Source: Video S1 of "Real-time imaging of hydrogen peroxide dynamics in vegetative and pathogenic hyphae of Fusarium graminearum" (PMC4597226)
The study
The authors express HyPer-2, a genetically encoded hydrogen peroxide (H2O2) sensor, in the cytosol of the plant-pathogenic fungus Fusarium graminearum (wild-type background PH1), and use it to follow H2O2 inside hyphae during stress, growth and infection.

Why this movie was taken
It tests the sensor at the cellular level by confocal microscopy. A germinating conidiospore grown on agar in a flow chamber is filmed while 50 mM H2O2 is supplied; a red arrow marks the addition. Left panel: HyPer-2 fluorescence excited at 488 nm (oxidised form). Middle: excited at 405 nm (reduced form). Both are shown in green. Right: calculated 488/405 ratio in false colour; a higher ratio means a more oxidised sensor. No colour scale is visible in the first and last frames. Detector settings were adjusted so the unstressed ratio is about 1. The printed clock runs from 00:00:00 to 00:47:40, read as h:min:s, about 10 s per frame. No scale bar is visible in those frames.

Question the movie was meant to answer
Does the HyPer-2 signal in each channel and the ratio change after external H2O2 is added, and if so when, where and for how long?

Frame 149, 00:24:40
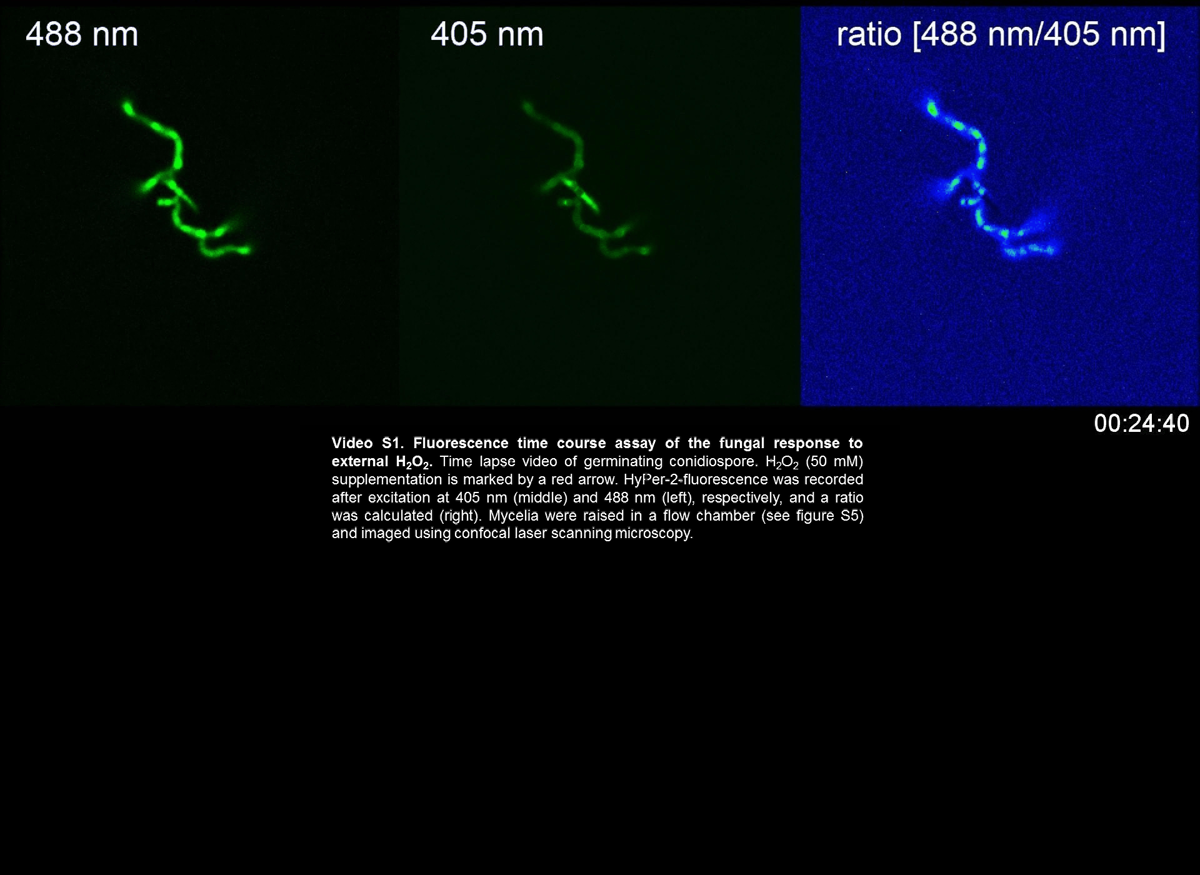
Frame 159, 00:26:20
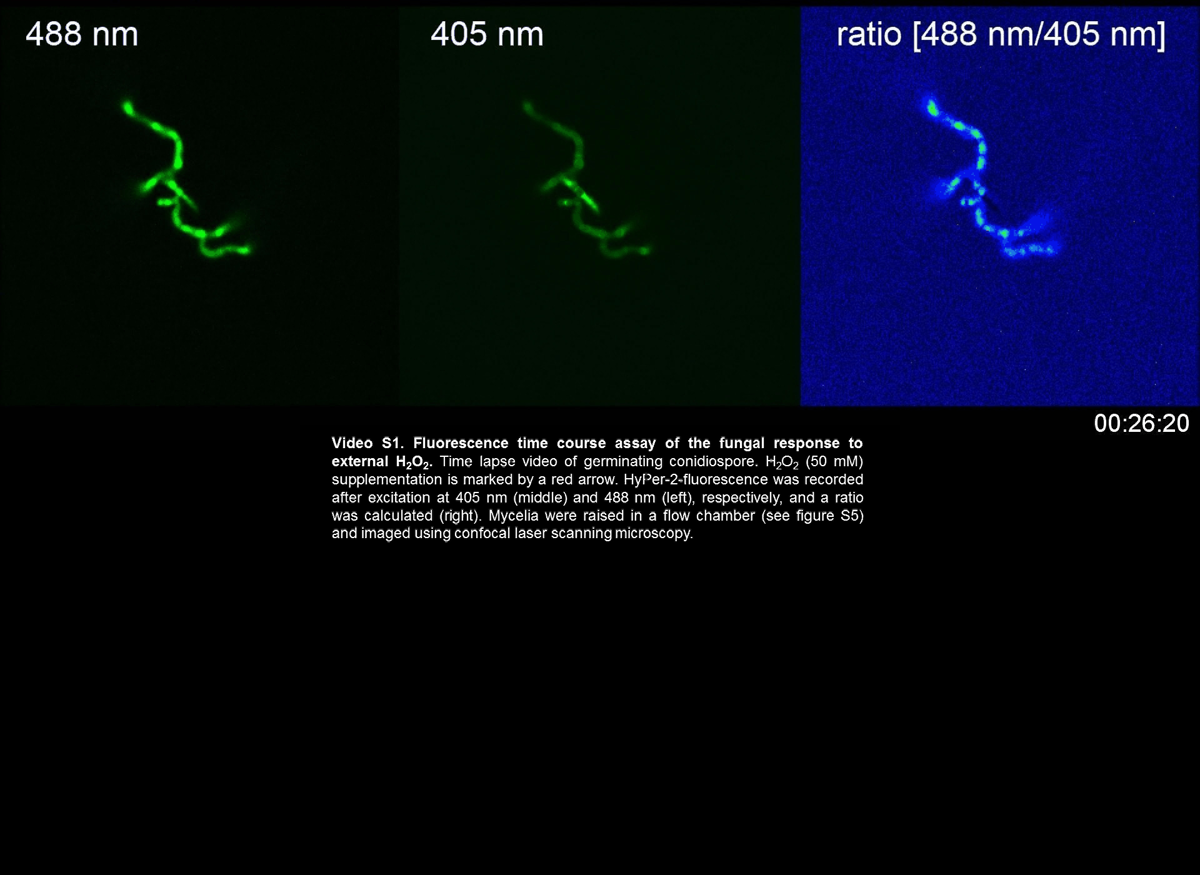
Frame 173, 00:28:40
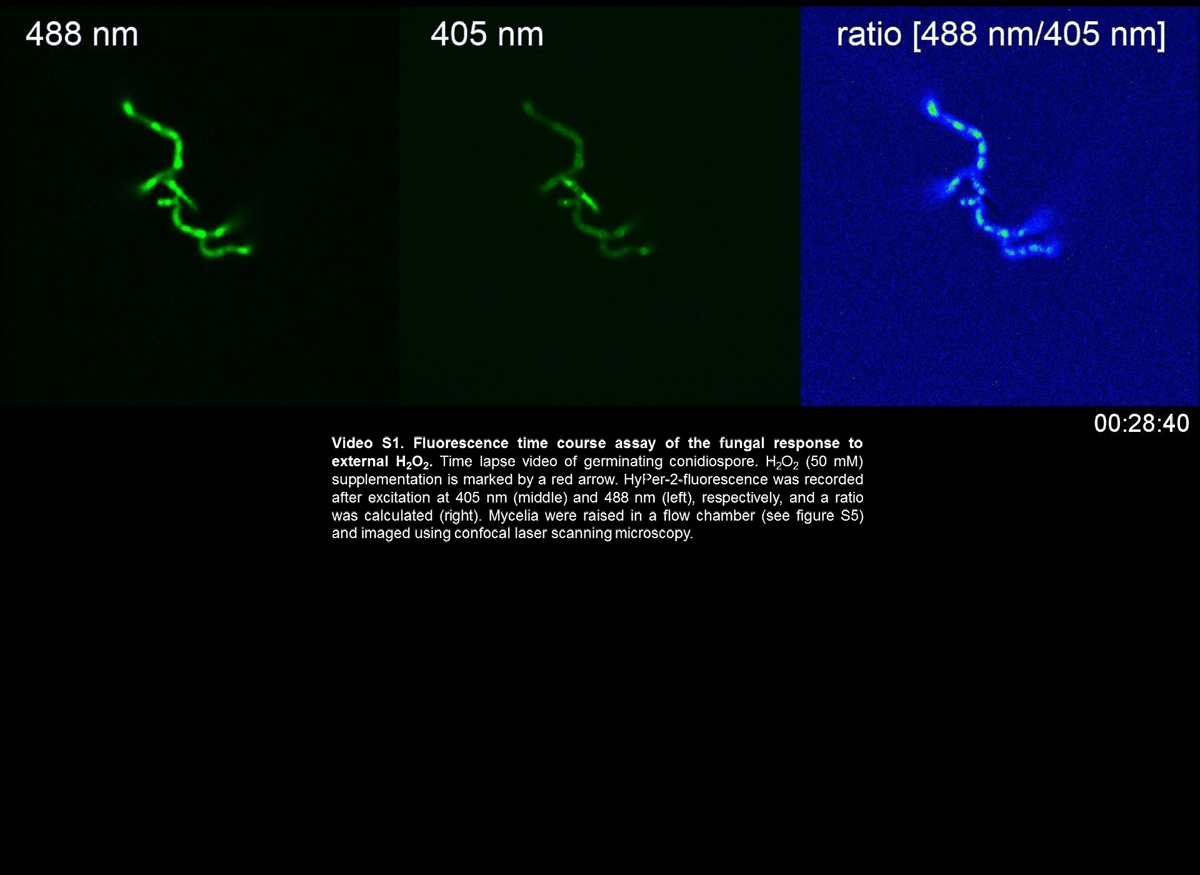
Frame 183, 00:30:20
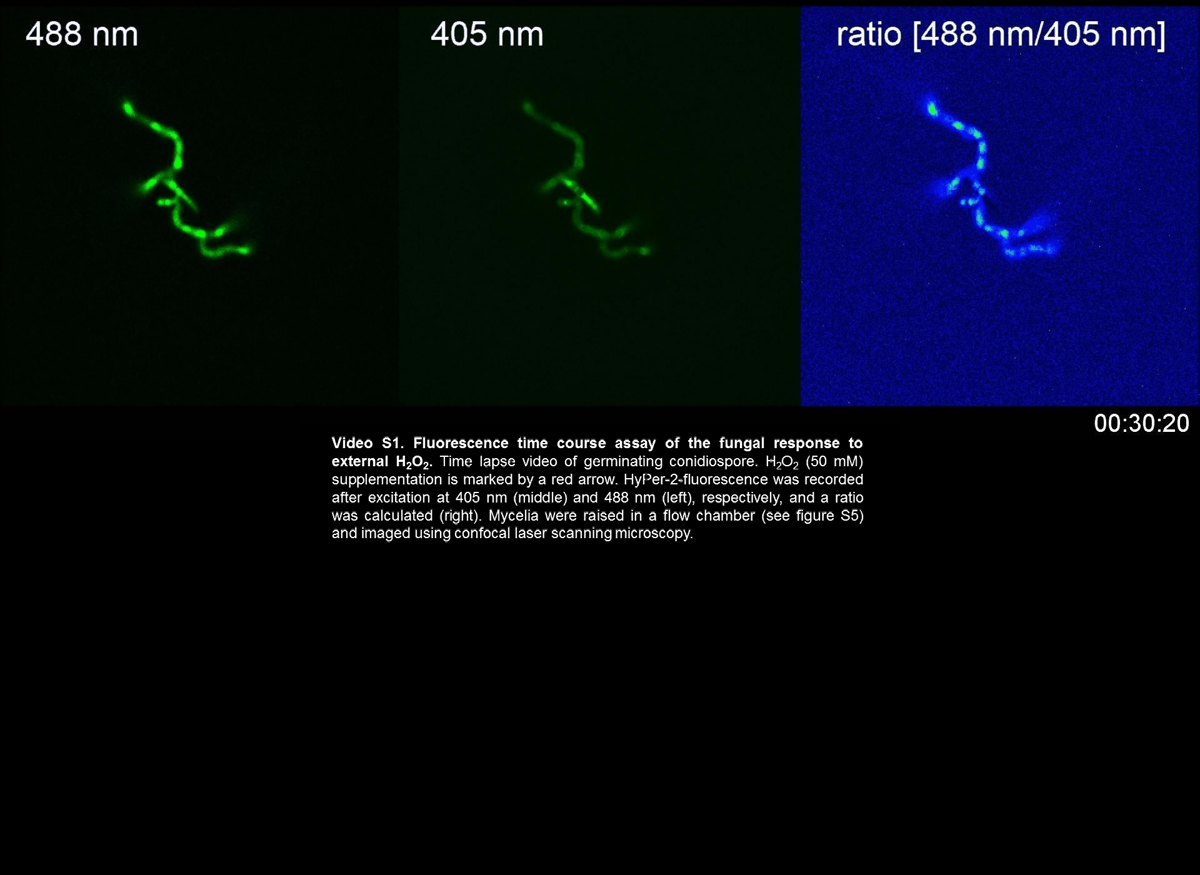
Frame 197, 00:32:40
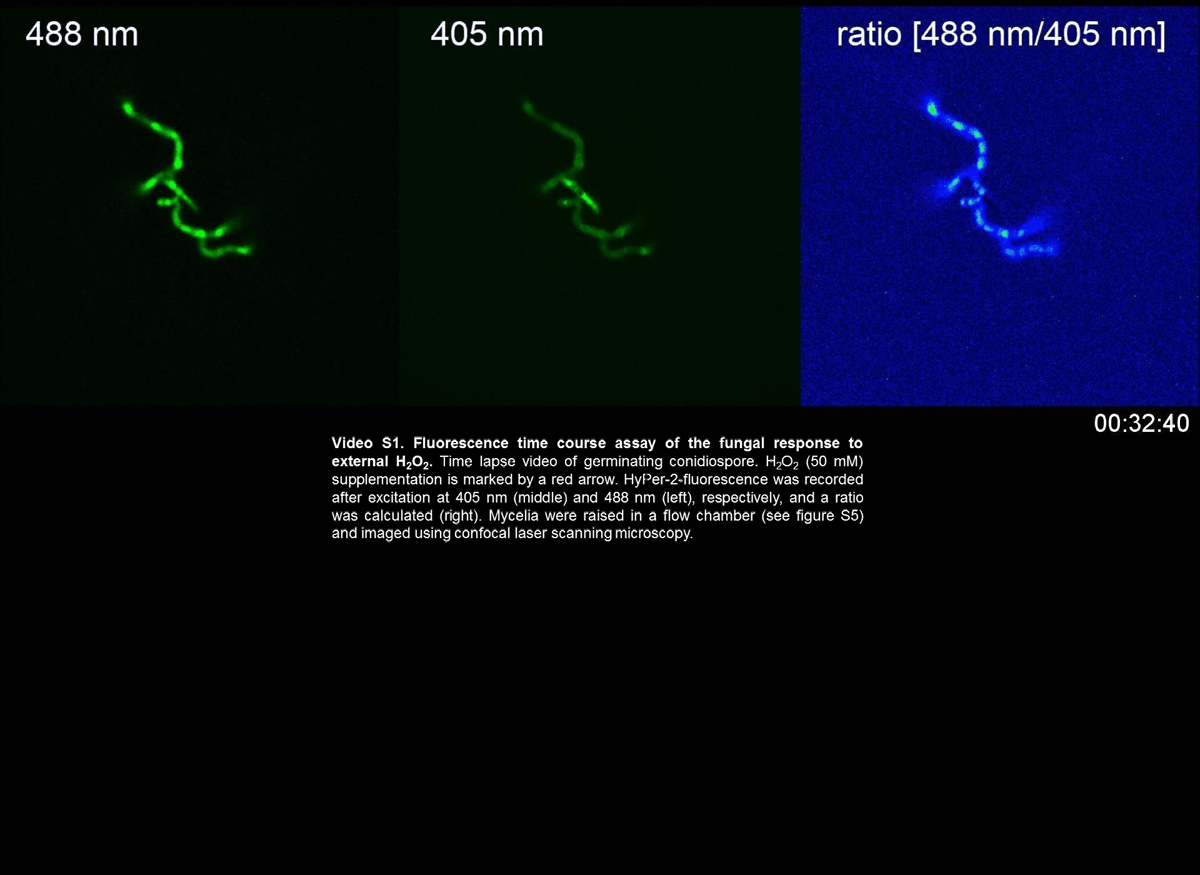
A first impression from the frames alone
Ratio falls for 23 minutes with no marked washout, while 405 nm never returns. Seen: the ratio peaks near 00:24:30 at about 2.4 times rest and falls to about 1.8 in every tube. By the measurements in the notes, 488 nm loses about four fifths of its gain while 405 nm stays level or slips. The pointed conidial cell stays nearly constant, so a loss of illumination or focus is unlikely. Established: simple re-reduction of HyPer should lower 488 nm and raise 405 nm, and pure loss of sensor molecules should leave the ratio unchanged. Neither alone fits. Inference: the hyphae may be partly re-reducing the sensor while losing sensor fluorescence, or the oxidised form may be selectively bleached, overoxidised or dimmed by acidification. Only the first would mean real adaptation under continuing oxidant.

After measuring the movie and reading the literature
Peroxide sensor signal fades, already plotted in paper
In one germinating fungal spore given one dose of hydrogen peroxide, the sensor's oxidised signal peaks and slowly falls while its reduced signal never recovers, a pattern the authors already plot, whose cause (recovery mixed with sensor loss is most likely) this movie cannot settle.

The cause cannot be tested here: outside peroxide, light dose, end-point reduction and a confocal pH control are all missing. What can be checked is the pattern, in one germling.

The fungus carries HyPer-2, a sensor that brightens under 488 nm light and dims under 405 nm light when peroxide oxidises it. After one addition (arrow in frame 23 only), 6 of 6 germ-tube regions peak at 2.3-2.5 times the resting ratio near frame 150 and end at 1.8-1.9. In the longest tube 488 nm falls from 1.73 to 1.16, while 405 nm slips from 0.71 to 0.63. 405 nm recovers in none of the six. These regions belong to one germling, and no other movie can test a repeat. Clipping and drift do not explain it. The conidial cell stays flat, against a failing lamp, but it barely responds and cannot control for sensor bleaching.

The reader was right that neither simple re-reduction nor uniform sensor loss fits alone. I compared four kinetic models. Falling oxidant with re-reduction and gradual sensor loss fits all six tubes best. This supports but does not prove it: several rival fits hit their limits, and I fixed one rate. Against my reading, 405 nm follows 488 nm almost linearly downward in six of six, just what selective bleaching of the oxidised form predicts. I give the mixed explanation 60% and selective bleaching 25%. The pH control drifts down after peroxide in plates (Fig. 2), but acid should raise 405 nm.

'Adaptation under continuing oxidant' is not shown. The chamber is filled by syringe with no pump described. In plates, where peroxide was not washed out, the ratio stays high for 20 minutes, which speaks against quick adaptation. Catalase from mature Aspergillus hyphae removes peroxide fast, but young cells may lack it (PMC10376852).

The finding is already in the source paper, PMC4597226. Its text reports a 'slow decrease', Fig. 4 plots the ratio nearly back to rest, and Fig. S6 plots both channels, 405 nm falling throughout. Only the explanation goes undiscussed. Fig. S4 shows that even DTT barely raises the 380 nm signal, so a missing 405 nm recovery is weak evidence of anything unusual.

One discrepancy is left. Figures said to come from this movie peak about 7 minutes after addition; the movie clock says about 21. Curves match in 5 of 5 tubes tested after a roughly threefold time stretch (hand-digitised). One clock may be wrong, or another series was plotted, so rates per minute should not be trusted.

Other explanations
(1) Light-driven selective loss of the oxidised form, about 25%. For: linear positive 405-versus-488 decline in 6 of 6, no 405 nm recovery, and both end levels in Fig. S6 also fit. Against: poorer full-trace fit in 6 of 6, with the fitting limits above; no light-dose test. Not excluded. (2) Acidification, about 8% as the main cause. For: the Fig. 2 SypHer ratio drifts from about 5.5 to 4.6 in 20 min after H2O2 although the text says no significant change; error bars are wide. Against: that drop is smaller than Fig. 4's 2.8 to 1.3, and acid should raise 405 nm (established). (3) Chemical over-oxidation, about 5%. Against: plate signal holds 20 min, and after DTT a second dose raises it again; colonies stay viable (Fig. S2). (4) Focus, lamp, drift, clipping, scaling, about 2%. Against: checks. The conidial cell is not a sensor-bleaching control: resting 488/405 is 0.52 against 1.07-1.32 in tubes and it hardly responds; mainly autofluorescence is my inference.

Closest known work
Nearest: PMC4597226 (source, opened): same experiment and same pattern plotted in Fig. 4 and S6; nothing is left as new in the observation, only my untested explanation and the clock mismatch. PMC5378400 (opened, passages): HyPer-3 re-reduction in Plasmodium under confocal, and falling roGFP2-Orp1 ratios attributed to H2O2- and light-induced bleaching; its HyPer-3 control was stable, which is against general HyPer ratio bleaching. Differs in organism, doses and 3 min length. PMC6972731 (opened, passages): HyPer in muscle cells rises with H2O2 and falls below its start after DTT; differs in cells and added DTT. PMC10376852 (opened, passages): secreted catalase of mature Aspergillus nidulans hyphae decomposes outside H2O2, but it suggests young cells may lack this, which weakens its use for germlings; no HyPer. PMC6829896 (not opened; search listing): EYFP photobleaching.

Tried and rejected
Clipping: rejected with unclipped pixels. Focus: sharpness about stable. Duplicate frames: none. Conidial cell as bleaching control: rejected. Decline per exposure, movie against Fig. S6: abandoned because of the clock mismatch. No-H2O2 movies as per-channel bleaching controls: impossible, ratio only. Four kinetic models: oxidant decline plus re-reduction plus uniform loss fitted best in 6 of 6, but bound-limited rivals make this supportive, not decisive.

